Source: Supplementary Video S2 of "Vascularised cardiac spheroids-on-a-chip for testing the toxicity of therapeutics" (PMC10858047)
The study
The authors make spheroids from human iPSC-derived cardiomyocytes, primary human cardiac endothelial cells and cardiac fibroblasts (4:2:1, about 3,800 cells each). They embed them in fibrin gel in a microfluidic chip where human endothelial cells (HUVECs) form a vessel network, and examine structure, function and drug responses.

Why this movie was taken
It belongs to the functional description of untreated spheroids, followed over 25 days in different culture settings. This one is a spheroid implanted in the chip, 25 days after implantation; companion movies show suspension, fibrin gel alone and late implantation. From the text, the spheroid was probably embedded at the same time as the HUVECs, without added pericytes. It is a single bright-field view, with no fluorescent marker. The methods give a 10X objective and recording at 60 frames per second; the playback rate and total real duration of this file are not confirmed. There are no printed clock, labels or scale bar.

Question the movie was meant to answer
What contractile activity, if any, does the implanted spheroid show at this late time, and where in the field is movement seen?

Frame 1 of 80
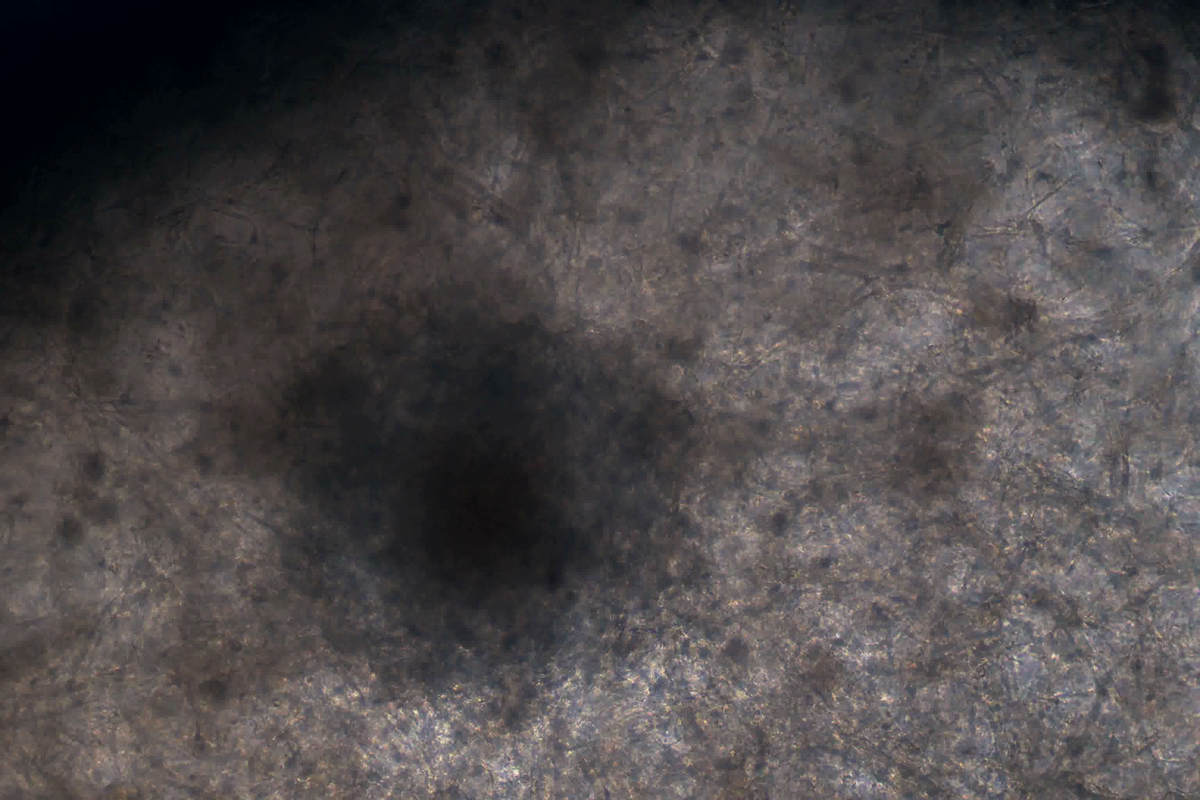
The cardiac spheroid sits in a fibrin gel that, 25 days after implantation, has been heavily populated by cells. Its dense core blocks the transmitted light because many cell layers are stacked there, while its edge fades into a looser halo rather than ending at a sharp border, suggesting that cells have spread into the gel or that the gel cells have grown up against it. Around it lies a crowded mat of fine, elongated processes and strands, probably HUVECs and fibroblasts that migrated out; without markers, neither cell type nor open vessels can be identified.

The iPSC-derived cardiomyocytes are the motor. In such cells generally, spontaneous depolarisation opens L-type calcium channels, calcium release from internal stores amplifies the signal, and myosin pulls on actin until calcium is pumped away. Gap junctions pass the excitation between myocytes, so a connected spheroid shortens as a unit and tugs on the fibrin and cells attached to it. Fibroblasts and endothelial cells do not beat, but they add matrix, stiffness and paracrine support.

The movie asks whether this coupling and force survive, and whether movement stays in the spheroid or reaches the surrounding tissue. One still frame cannot say whether the muscle is contracted or resting, so it serves as the reference position.

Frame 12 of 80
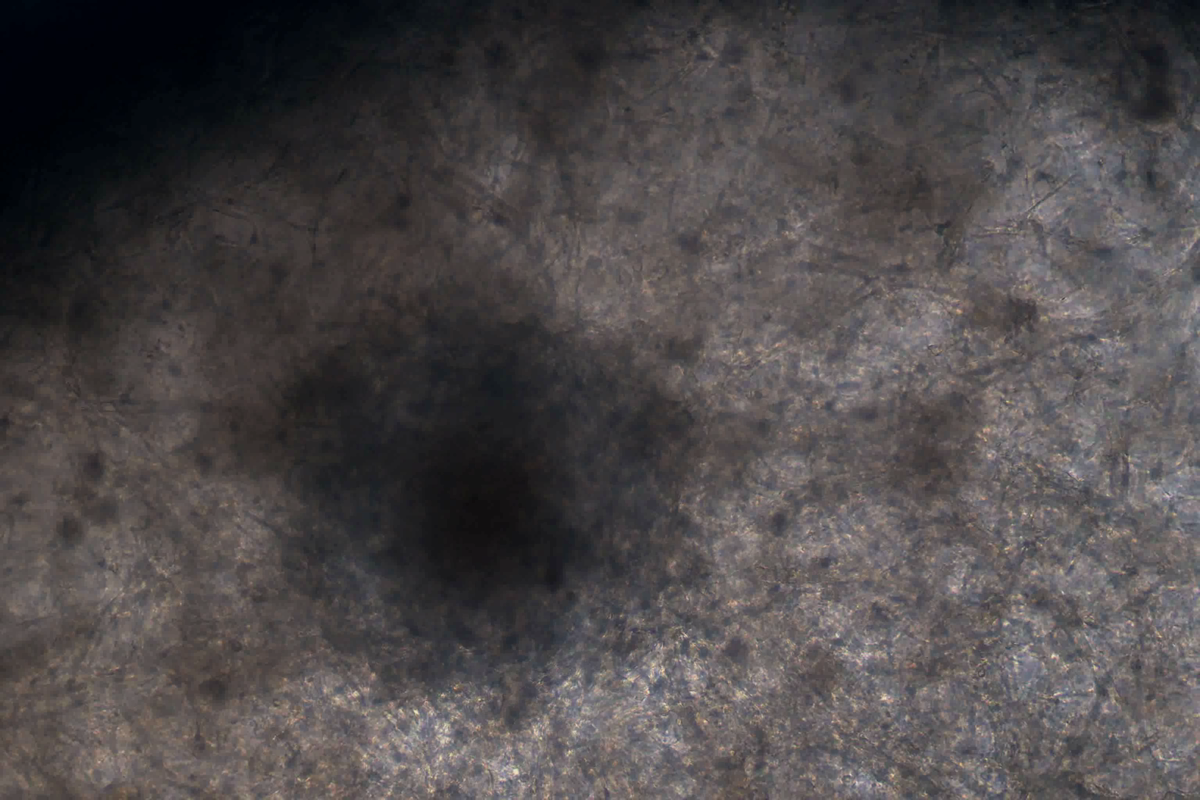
The spheroid is beating: its cardiomyocytes shorten and recoil three times in this stretch, around frames 4, 8 and 12, with relaxed positions between. At each beat the gel tissue beyond the margin with the small projection, on the neighbouring flank and on the opposite margin is drawn inward together, toward the end of the core where the compact dark spot lies. Opposite sides move in opposite directions, which needs a pulling centre and cannot come from drift or stage shake.

The shortening is very small. Tissue next to the projection moves only about 0.2% of the spheroid's width, so the beat is easily missed by eye. Calcium-triggered actomyosin force is probably working against a cell-filled fibrin gel that lets the muscle shorten little, although few working myocytes would look the same.

A beat every four frames would be about 900 per minute at 60 frames per second, which human myocytes cannot do. The file therefore does not keep the recording rate, and no rate in beats per minute can be read from it. Comparable human microtissues of cardiomyocytes, endothelial cells and fibroblasts beat about 54 times per minute (PMC4922542).

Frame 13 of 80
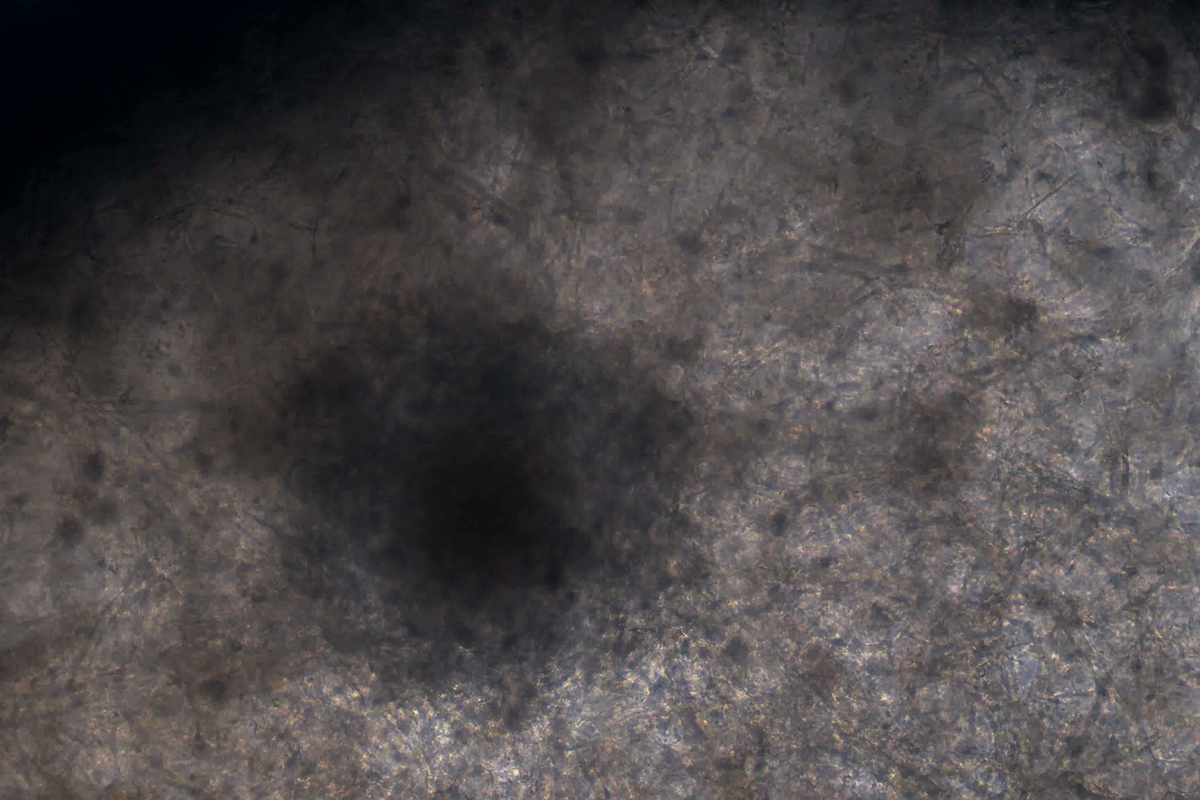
The spheroid relaxes in this single step. The tissue outside the margin with the projection moves back outward by most of the distance it had been pulled, and the neighbouring flank moves out with it, as expected when calcium is pumped away, cross-bridges detach and the stretched gel recoils.

The opposite margin moves back much less, because it had been pulled in only slightly at frame 12. The two sides may therefore not be at the same point of the beat, although one step cannot settle this. The abrupt change in fine texture across the whole field is a video-compression effect, but the opposed outward movements on different sides are not.

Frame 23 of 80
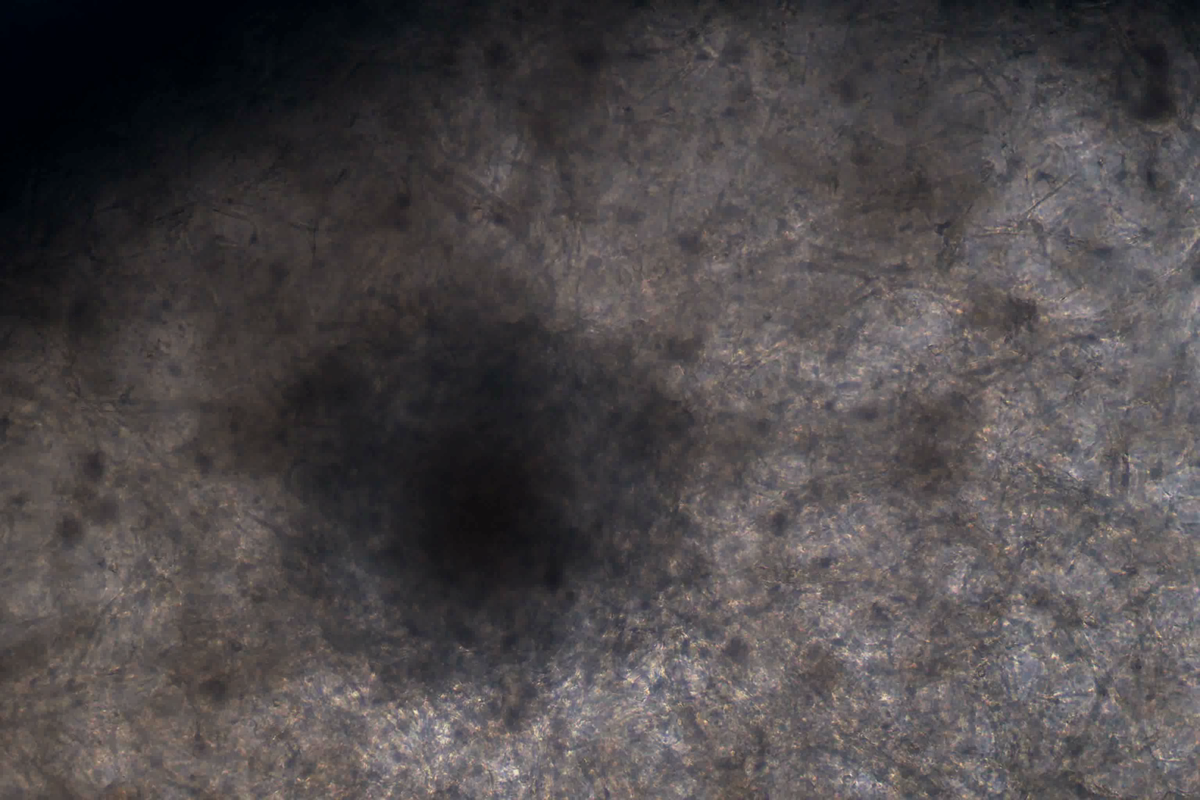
The spheroid beats twice more, around frames 16 and 21, and is relaxed again by frame 23. The first of these beats shows that its parts do not shorten at the same instant. At frame 16 the tissue outside the margin with the projection is already pulled in while the opposite margin has not moved; by frame 17 the first side is letting go and the opposite side is being drawn inward. Around frame 21 the beat is caught late, with the opposite margin pulled more strongly than the first.

A contraction that begins near the projection and reaches the other side later would produce this order. Slow gap-junction conduction through a mixed tissue, or two myocyte groups coupled with a delay, are probable causes, but no voltage or calcium signal is recorded.

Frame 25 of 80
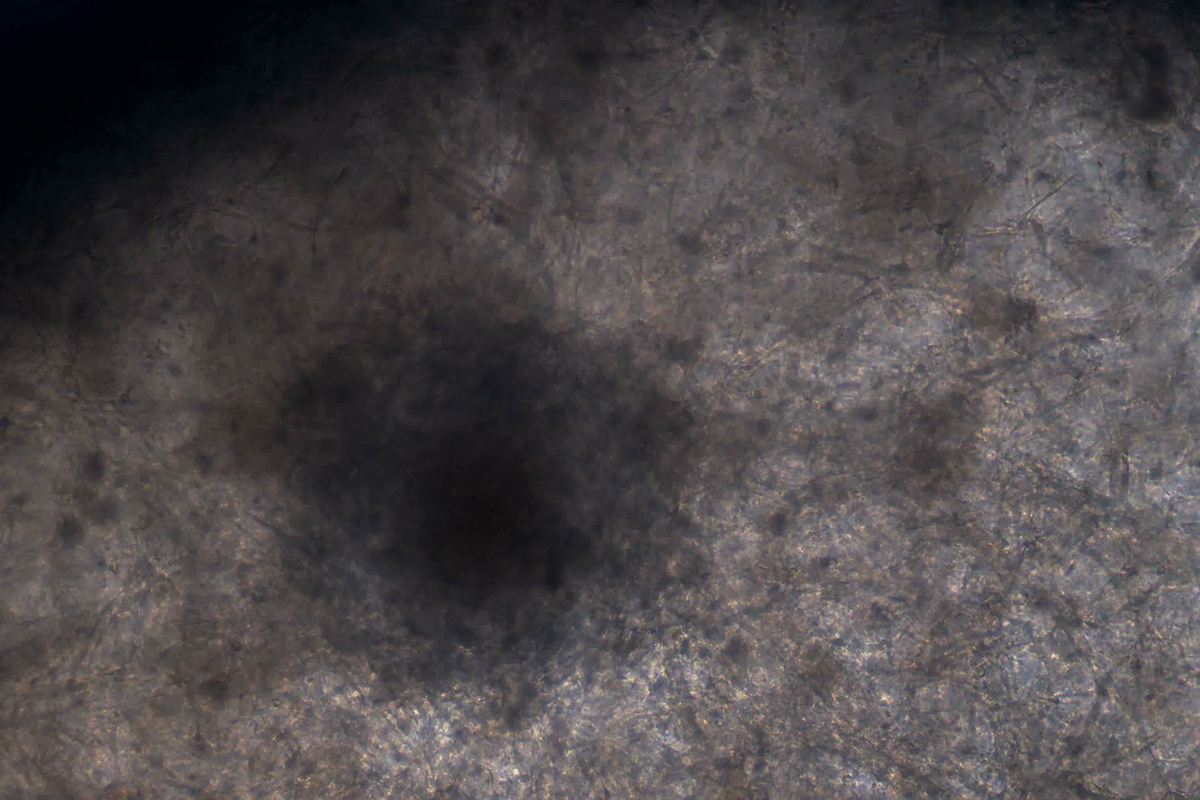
The spheroid contracts as a whole. From a relaxed position at frame 24, frame 25 shows the gel tissue on the projection side, the neighbouring flank and the opposite margin all pulled inward, by about 0.1 to 0.2% of the spheroid's width. This frame catches the phase in which the earlier and later contracting sides overlap, so the pull converges from most of the visible margin.

Movement spreads well beyond the muscle: gel on the flank side is drawn toward the spheroid at a distance of about a spheroid width, with less movement farther out. The fibrin and its cells are therefore mechanically attached to the myocytes and carry their force outward. The softening of texture in the opaque core is a compression effect, and shortening inside it cannot be followed.

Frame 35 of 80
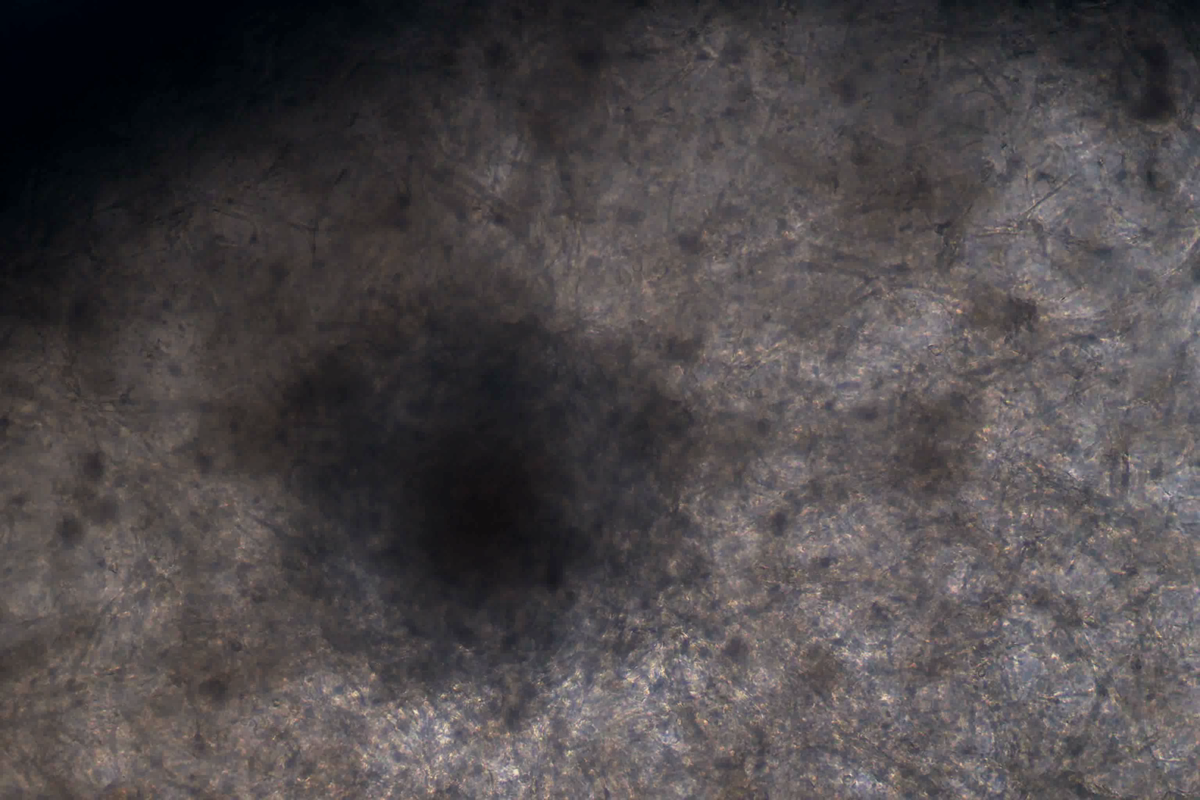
The spheroid completes one beat and makes two more. It holds the contraction at frame 26, relaxes by frames 27 and 28, contracts at 29 and 30, relaxes by 31 to 33, and starts again at frame 34. The relaxed position recurs each time, so the myocytes recover their length between twitches and are not in contracture.

The last beat repeats the earlier order: at frame 34 the tissue by the projection is pulled inward while the opposite margin is still; at frame 35 that first side is relaxing as the opposite margin is drawn in. The repetition suggests that the same region leads, probably the site of the dominant pacemaker or the earliest activated muscle. Some successive frames repeat the same image, so the exact duration of a twitch is not resolved.

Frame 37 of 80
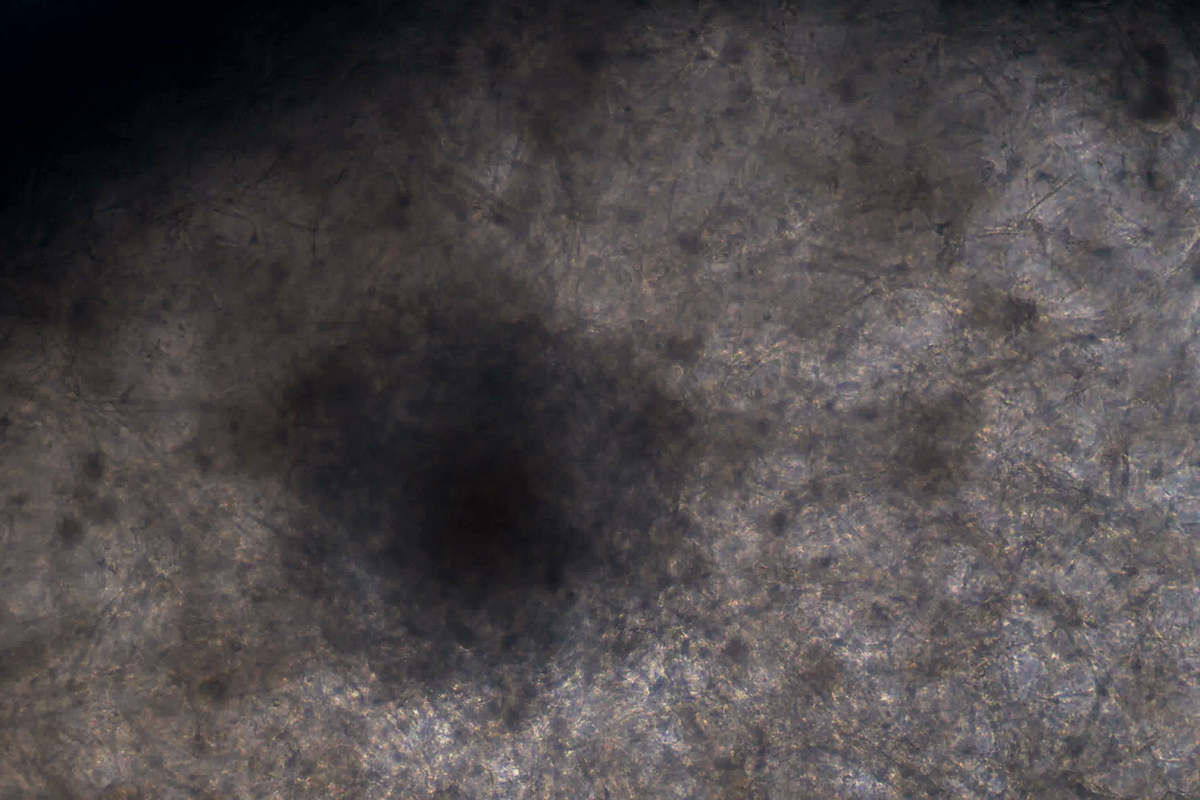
The spheroid finishes relaxing. The opposite margin, still pulled in at frame 35, returns outward by frame 36, and by frame 37 all the mobile gel tissue around the spheroid is at its resting position. This is the diastole between two beats: the muscle has lengthened, and recoil of the stretched fibrin and matrix probably helps it do so.

The fine texture changes abruptly at frame 37, as it did at frame 13, while the tissue barely moves. That 12-frame recurrence is video compression, and it is separate from the beat, which comes roughly every four to five frames.

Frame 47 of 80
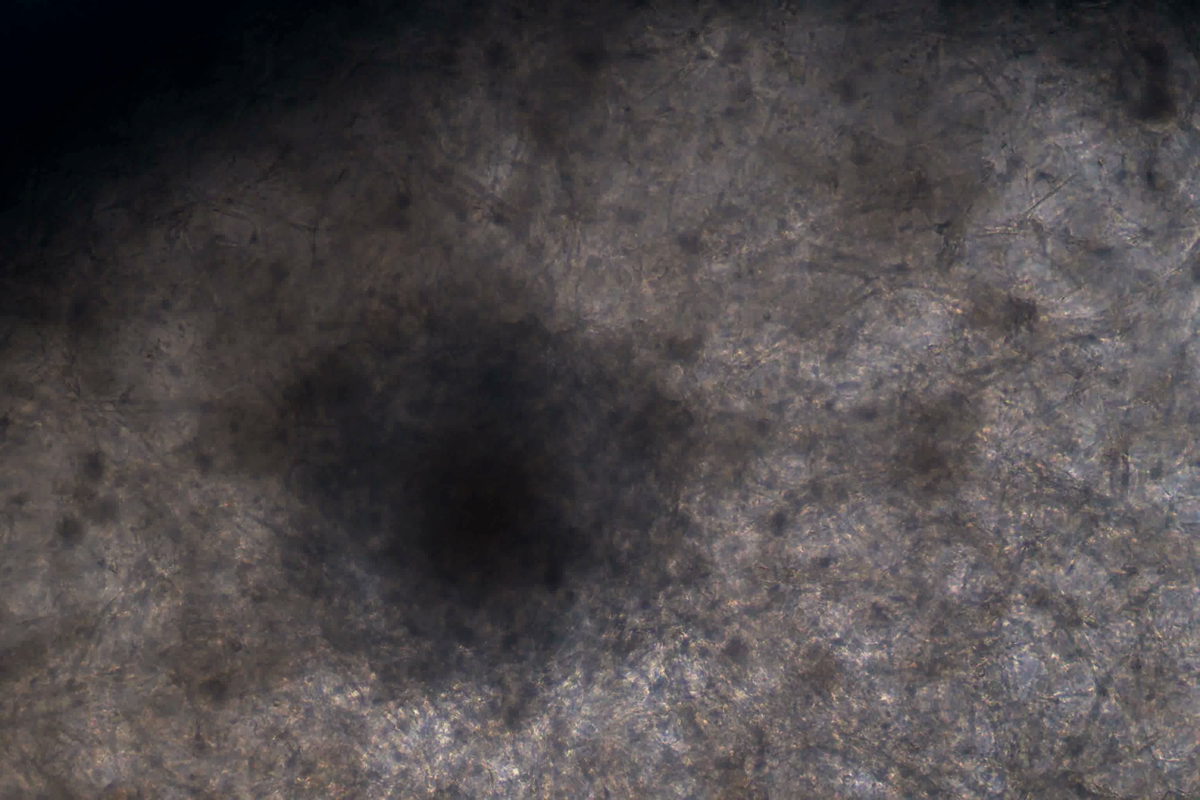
The spheroid beats three more times, around frames 39, 43 and 47, with relaxed positions at 40 to 42 and at 46. At frames 43 and 44 the pull is close to its greatest: tissue beside the projection moves in by about 0.2% of the spheroid's width, and the flank and opposite margin close in with it.

The other two beats are caught at different phases. At frame 39 the opposite margin is strongly drawn in while the projection side has partly let go; at frame 47 the projection side and flank are pulled in and the opposite margin has hardly moved. With so few frames per beat, the size of the pull in any one frame depends on when it was sampled, so these differences do not show that beats vary in strength.

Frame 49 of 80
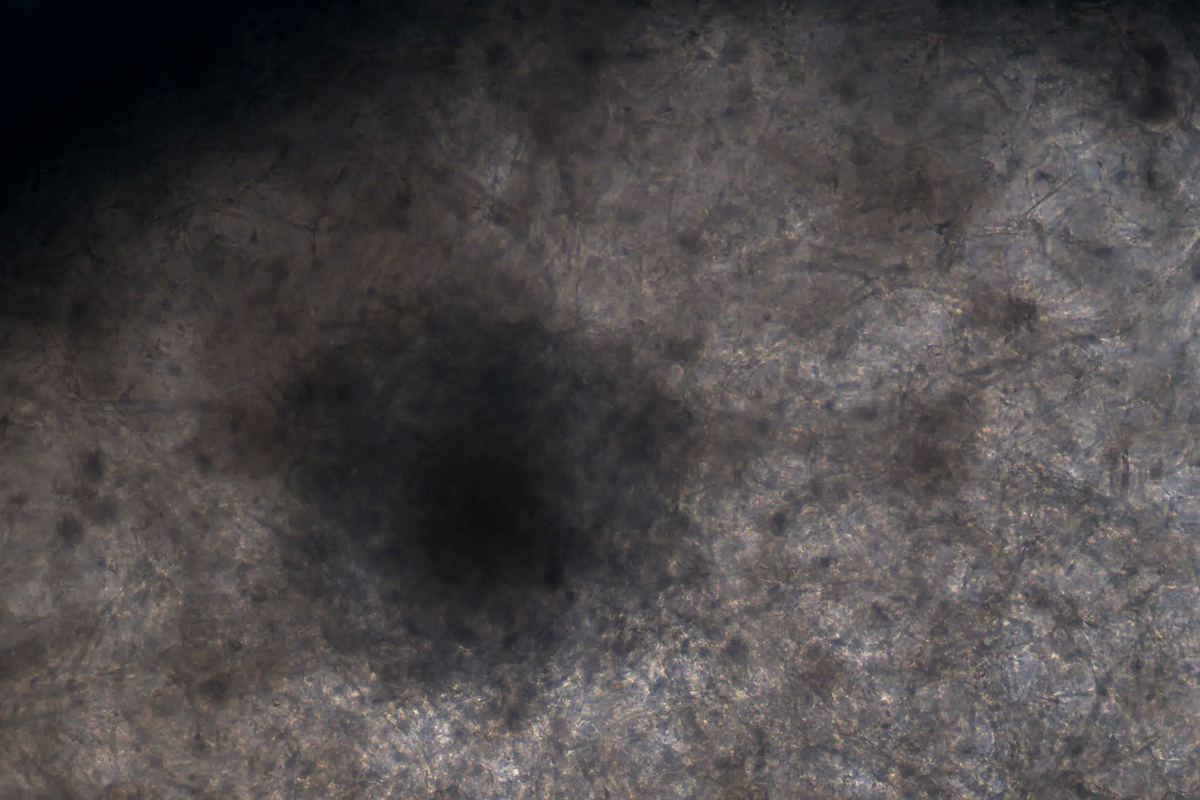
The spheroid passes from contraction into relaxation. Frame 48 repeats the contracted image of frame 47, and by frame 49 the tissue outside the margin with the projection has moved back outward almost to rest. The opposite margin is then drawn slightly inward, so its shortening lags behind, as in the earlier beats.

The lag is unlikely to be slow transmission through the gel, because distant gel on the flank side has moved almost in step with the tissue near the spheroid. It probably arises in the muscle itself, through delayed activation of one region. The texture change at frame 49 is compression and does not account for these opposed movements.

